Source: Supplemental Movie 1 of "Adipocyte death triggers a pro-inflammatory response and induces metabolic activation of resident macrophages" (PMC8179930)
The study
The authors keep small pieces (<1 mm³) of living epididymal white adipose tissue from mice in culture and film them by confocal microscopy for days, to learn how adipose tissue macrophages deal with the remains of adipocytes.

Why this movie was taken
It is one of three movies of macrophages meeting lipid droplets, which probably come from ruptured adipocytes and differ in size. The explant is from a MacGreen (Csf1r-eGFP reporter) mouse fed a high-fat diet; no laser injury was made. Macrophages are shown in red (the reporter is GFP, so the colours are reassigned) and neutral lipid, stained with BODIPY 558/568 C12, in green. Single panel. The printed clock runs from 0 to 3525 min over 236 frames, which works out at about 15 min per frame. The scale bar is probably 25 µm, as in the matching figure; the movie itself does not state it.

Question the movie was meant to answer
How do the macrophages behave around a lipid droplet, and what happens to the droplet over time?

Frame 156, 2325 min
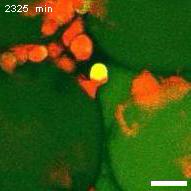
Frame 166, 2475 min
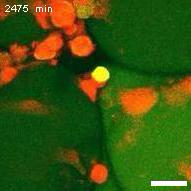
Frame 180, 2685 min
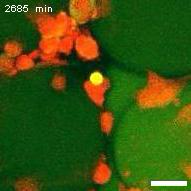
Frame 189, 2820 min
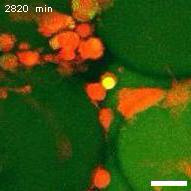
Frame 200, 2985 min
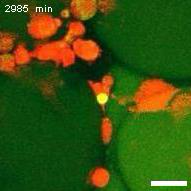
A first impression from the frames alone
The droplet keeps shrinking while it appears perched on a wedge-shaped macrophage, so full internalisation may come late. From about 2205 to 2685 min the lipid sits in a shallow cup at one end of the macrophage. Much of its far edge borders dark interstitium or adipocyte with no resolvable reporter rim, yet it narrows from about 13 to 9 µm. Only later (clearly at 3090-3210 min) does cytoplasm lie on all visible sides of it. One reading is a two-stage process: the lipid is first eroded from a held contact, perhaps by exported lysosomal enzymes as described for adipocytes too large to engulf, and the reduced remnant is then swallowed. This would question the simple order of early engulfment followed by intracellular digestion. An unresolved thin cytoplasmic shell is the main alternative. The reporter-channel signal over the lipid does not visibly fall back, which favours the shell if that signal reports coverage.

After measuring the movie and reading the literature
Perched fat droplet probably already wrapped by macrophage
In one filmed event, a fat droplet that seems to sit on the edge of a macrophage while it shrinks still carries most of the macrophage signal it gained 19 hours earlier, so it was more likely already wrapped and being digested than waiting to be swallowed, though the film cannot prove that the wrapping was closed.

First, what cannot be tested. Whether the macrophage membrane closed around the droplet, and where the lipid is digested, needs z-stacks, a membrane label or an impermeant probe. My control for optical blur did not come out clean. All of this is one droplet in one movie.

What is there. From about 2205 to 2685 min the droplet looks perched on a wedge-shaped macrophage and shrinks from 13.0 to 9.0 µm, with a plateau near frames 163-171. The first reader's observation stands.

Is the far side naked? The movie offers 17 hours in which the same droplet sat free. Red just outside the far edge was then 4.9 grey levels; when perched it was 21, and 33 of 33 perched frames exceeded the free maximum. The signal appeared around the whole outline over frames 68-70 and was patchy over the lipid at 71-72, as in a spreading cell. But before uptake, 23 profiles with bright red inside the rim already had an outside halo of 33-50. Blur from cytoplasm above or below could therefore make the halo. The halo also fades with time and is weakest in part of the perched stage. The sturdier sign is red over the far rim of the lipid itself: 165 when free, 240 after wrapping, 236 when perched. It shows that cytoplasm stayed over or under the droplet, not that it was sealed.

Is perching a separate digestive stage? Average rates before, during and after are -0.49, -0.45 and -0.44 µm/h. Before wrapping, the diameter hardly changed even while red cells touched the droplet (-0.04 µm/h; brief contacts). Shrinkage began after wrapping, though in the first 2.5 h it cannot be told from zero. One-sided cytoplasm was also present earlier. The simplest account is an off-centre phagosome in a cell that changes shape, at about 0.75. Contact digestion with late swallowing, or an unsealed cup, keeps about 0.2.

The paper. Fig. 1A shows this event, including a one-sided stage, as efferocytosis, defined as full engulfment then intracellular degradation. Supplemental Figures 1 and 2 show thin GFP rings around swallowed beads and some small lipid droplets. It does not discuss the perched interval. The nearest alternative mechanism, exophagy (PMC4878183), is established for adipocytes too large to engulf; this droplet began near 20 µm. Movies 2-4 give no repeat; one fragment in Movie 2 with one-sided contact did not shrink in 5 of 9 usable points.

Verdict. The appearance is real; late engulfment is not supported but not excluded. What is added is one size curve. Interest is low.

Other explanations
1. Held, partly exposed droplet digested at the contact (exophagy), then swallowed at about frame 180-190: about 0.12. For: no resolved far rim, far-side signal weakest in part of the perched stage, cap appears at 182-188, exophagy established for large dead adipocytes (PMC4878183). Against: in-lipid far-side red stays at 236, no lasting rate change, almost no shrinkage during earlier touching (brief, small contacts, so an imperfect control), flat fragment in Movie 2 (5 of 9 points).
2. Wrapping that is nearly complete but open out of the plane, or that reopens: about 0.08. Predicts the same images; fits the weakening halo.
3. Optical cause for part of the signal: blur explains some or all of the far-side halo, but not the in-lipid jump. Shrinkage itself as an artefact: about 0.05; it continues for about 40 h with a sharp, saturated green edge. The plateau at frames 163-171 may be focus or shape.
4. The wedge is a second cell: it grows from the crescent at frames 140-151, so one cell is simpler; untested, and does not decide the question.

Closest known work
PMC8179930 (source, opened): nearest; same event, read as full engulfment then intracellular digestion. Left as new here: only a diameter curve and far-side intensity measurement for one event.
PMC4878183 (opened, passages): acidic extracellular digestion of dead adipocytes and uptake of pieces. Same as the proposed mechanism; differs in targets too large to engulf and in direct lysosome, pH and EM evidence.
PMC12848297 (opened, passages): lysosomal exocytosis in adipose explants; CLS and enzyme release, not single small droplets.
PMC12970334 / PMC13649258 (abstracts only): DNase activity in phagocytic cups before closure.
PMC4813320 (abstract only): lysosomal synapse on aggregated LDL.

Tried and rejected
Fixed-threshold bare fraction: about 60-70% bare in all wrapped stages, so no test of coverage. Half-maximum red-green offset: sub-resolution. Blurred-edge simulation: a brighter clipped interior widens an edge. Blur control in pre-uptake bright sectors: bright inside goes with a high halo, so the halo was demoted from main evidence. Slopes of short sub-windows of the perched stage (-0.52, -0.71) disagree with the whole-stage -0.45 because of the plateau. Lower green oval: only brightest pixel read, not used. Movie 2 tracking failed by merging in 4 of 9 points. Centring is uncertain after about frame 215.

